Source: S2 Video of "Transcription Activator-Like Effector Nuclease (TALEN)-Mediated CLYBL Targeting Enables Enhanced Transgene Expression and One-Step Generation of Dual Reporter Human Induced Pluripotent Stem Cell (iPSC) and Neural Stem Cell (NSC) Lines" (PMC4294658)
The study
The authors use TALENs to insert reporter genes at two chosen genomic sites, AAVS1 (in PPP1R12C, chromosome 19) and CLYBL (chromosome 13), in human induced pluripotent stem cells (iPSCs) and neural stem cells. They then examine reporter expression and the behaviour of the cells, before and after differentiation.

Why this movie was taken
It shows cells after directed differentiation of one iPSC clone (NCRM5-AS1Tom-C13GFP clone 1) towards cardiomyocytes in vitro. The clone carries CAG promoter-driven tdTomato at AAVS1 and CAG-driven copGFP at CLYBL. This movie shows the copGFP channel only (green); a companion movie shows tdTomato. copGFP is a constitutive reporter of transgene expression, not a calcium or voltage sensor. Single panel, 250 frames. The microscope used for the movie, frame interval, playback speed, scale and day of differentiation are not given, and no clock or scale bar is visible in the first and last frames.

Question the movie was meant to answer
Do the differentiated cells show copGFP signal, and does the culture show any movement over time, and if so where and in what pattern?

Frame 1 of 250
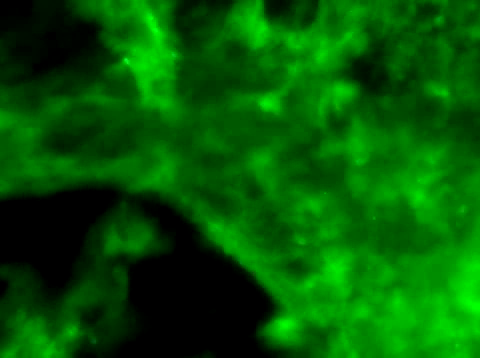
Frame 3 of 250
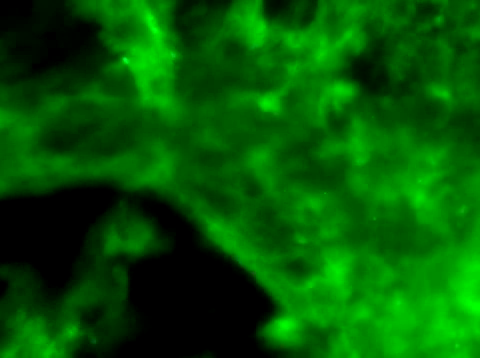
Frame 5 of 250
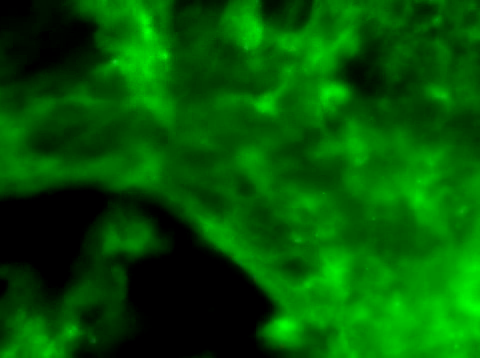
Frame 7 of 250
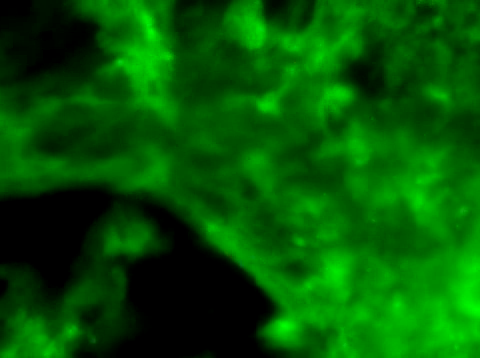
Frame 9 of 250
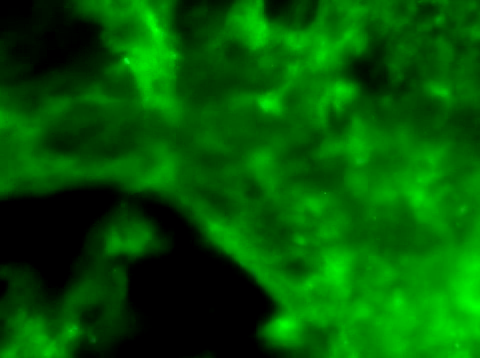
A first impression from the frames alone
A small movement in a different direction precedes each main stroke, and the sheet peaks last, so the beat may have two mechanical sources. In frame 3 the edge crest draws back obliquely into the tissue while the deeper sheet shifts the other way. The large pull along the band follows in frames 4 to 5, and the sheet peaks last, in frame 6. In the kymograph, the faint line below the strand forms slanted segments once per cycle, out of step with the strand's own crossing. That suggests slow displacement continues through the interval called rest. A single distant pull on a passive sheet would most simply move everything along one line, whereas two directions with a fixed order suggest a second contracting region or an anisotropic elastic link. Two coupled regions with a fixed delay is my inference; a viscoelastic lag in passive tissue is the main alternative.

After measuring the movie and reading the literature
Heart-cell sheet moves in staggered, two-direction beats
In one beating sheet of heart cells grown from stem cells, a small sideways shift came before the large pull and the far side of the sheet peaked last in all 51 beats scored in two films of the same field; the cause was not tested, but it resembles the staggered regional pulling already described in such cultures.

The culture is a sheet of human iPSC-derived cardiomyocytes with a concave free edge and a band running left. Each beat swings the band about 16 px left and back. The first reader saw a small earlier movement in another direction and a late peak deep in the sheet. Both are real in this field.

I tracked the tissue by optical flow and folded it at 7.51 frames per beat. At frame 3 the edge crest has gone 2.5 px left and 2.6 px up into the tissue, and the lower deep sheet 1.6 px down. The main pull follows in frames 4 and 5, and the deep and right sheet peak in frame 6. Beat by beat, the mid-sheet and crest lift precede the half-stroke and the deep sheet peaks after it in 32 of 32 complete beats, and in 19 of 19 in the companion tdTomato movie. The opposite motion of the deep sheet is firm in the main movie (32 of 32) but seen in 14 of 19 beats in the companion. Points follow open loops. The companion is the same field, so this is a technical repeat of one culture.

The mechanism is untested, since there is no calcium, voltage, clock or intervention. What the motion can say is limited. A passive sheet pulled only by the left band edge does not give the vertical movement, in uniform form or in any of 378 uneven viscoelastic versions (best R2y 0.07). That favours more than one drive. But when all borders carry their measured motion, an uneven passive sheet can reproduce much of the interior (up to R2 0.74 for the mid-sheet), so shortening inside the view is not required. Across the whole field, the band trace and a lagged copy of it fit as well as any two waveforms. A single remote source acting by several paths therefore remains possible. Even the sign is open: stroke and return speeds differ by only 4-10%, and the visible tissue is net stretched when the band is left, so the precursor could be a relaxation tail. Brightness and sharpness also change slightly with the beat, so some motion may be out of plane.

The paper uses the movies to show that beating cells keep both reporters; its text passages, Figure 3E, S5 Fig and supplementary files that I read contain no motion analysis. Multiphasic regional motion despite identical action potentials is known on rigid dishes (PMC9299844), as is contraction starting at multiple sites (PMC7511828). This is one clear example at a free edge, and not evidence for exactly two sources.

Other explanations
1. One source with viscoelastic lag in uneven, anisotropic or nonlinear passive tissue: about 28%. For: one trace plus its lag reaches the rank-2 ceiling, and border-driven uneven sheets fit the interior fairly well at best. Against: a drive through the left band edge fails in all 378 sheets for vertical motion. A single remote source pulling on several borders by different paths was not excluded.

2. Conduction delay of one excitation wave: not separable from the kept explanation, as it is one way to get staggered drives. No clock or scale, so no speed can be computed. PMC9299844 finds multiphasic motion without differing action potentials.

3. Out-of-plane motion or refocusing as the main cause: about 10%, likely a contributor. In main, deep brightness varies 0.971-1.027 and sharpness 0.92-1.04 over the beat; band sharpness varies 0.92-1.15. Against: smooth vectors up to 5 px, two tracking methods agree, both channels match.

4. Sampling, encoding or tracking artefact: under 2%. Two sampling rates give the same order, and known-answer error is well below the effect.

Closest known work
Nearest: PMC9299844 (opened by keyword). hiPSC-CM monolayers on rigid glass or plastic show multiphasic contraction across the monolayer although action potentials in the same areas are identical; it disappears on detachment. Their model has strong cells shortening while neighbours are stretched. Same: staggered regional motion in a connected iPSC-CM culture. Different: they had electrical, calcium and substrate tests.

PMC7511828 (opened by keyword): excitation spreads unidirectionally over the sheet, but contraction starts at multiple sites and relaxation at the centre, with fast and slow relaxation phases. Same: direction and order of motion vary by region. Different: sheets on an electrode array, no torn edge or band.

What is left as new: only the particular geometry, an oblique lift of a free edge before a long pull along a band and a late deep peak, counted in one field.

PMC8828044 (opened by keyword): asymmetric pacing of engineered heart tissue gives dyssynchrony; no regional vectors in the passages read.
PMC10643565 (opened by keyword): contraction signals in 3D clusters depend on depth and orientation; bears on the out-of-plane rival.
PMC5940117 (abstract only): net-shaped cultures move more and faster than sheets.

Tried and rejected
- Counting sources by space-time modes: a lag and a second source both give rank 2.
- My earlier argument that the uniform border-driven sheet (mid-sheet R2 0.02) needs a source inside the field: withdrawn, because uneven passive sheets reach 0.74.
- Area-strain maps to place active regions: small alternating patches, not usable, although correlated 0.88 between channels.
- Telling contraction from relaxation by speed: ratio 1.04-1.10, too close to one.
- Same-sign passive filters: R2 0.80-0.92 for deep and right in main, suggestive only; 0.47-0.84 for mid-sheet, crest and deep.
- Conduction speed: no frame interval or scale.
- A counter for deep peak before band return in a check was never filled in by the script; its zero means nothing.
- Script failures: a check printed nothing, a check stopped before S1 and was repeated as a check.

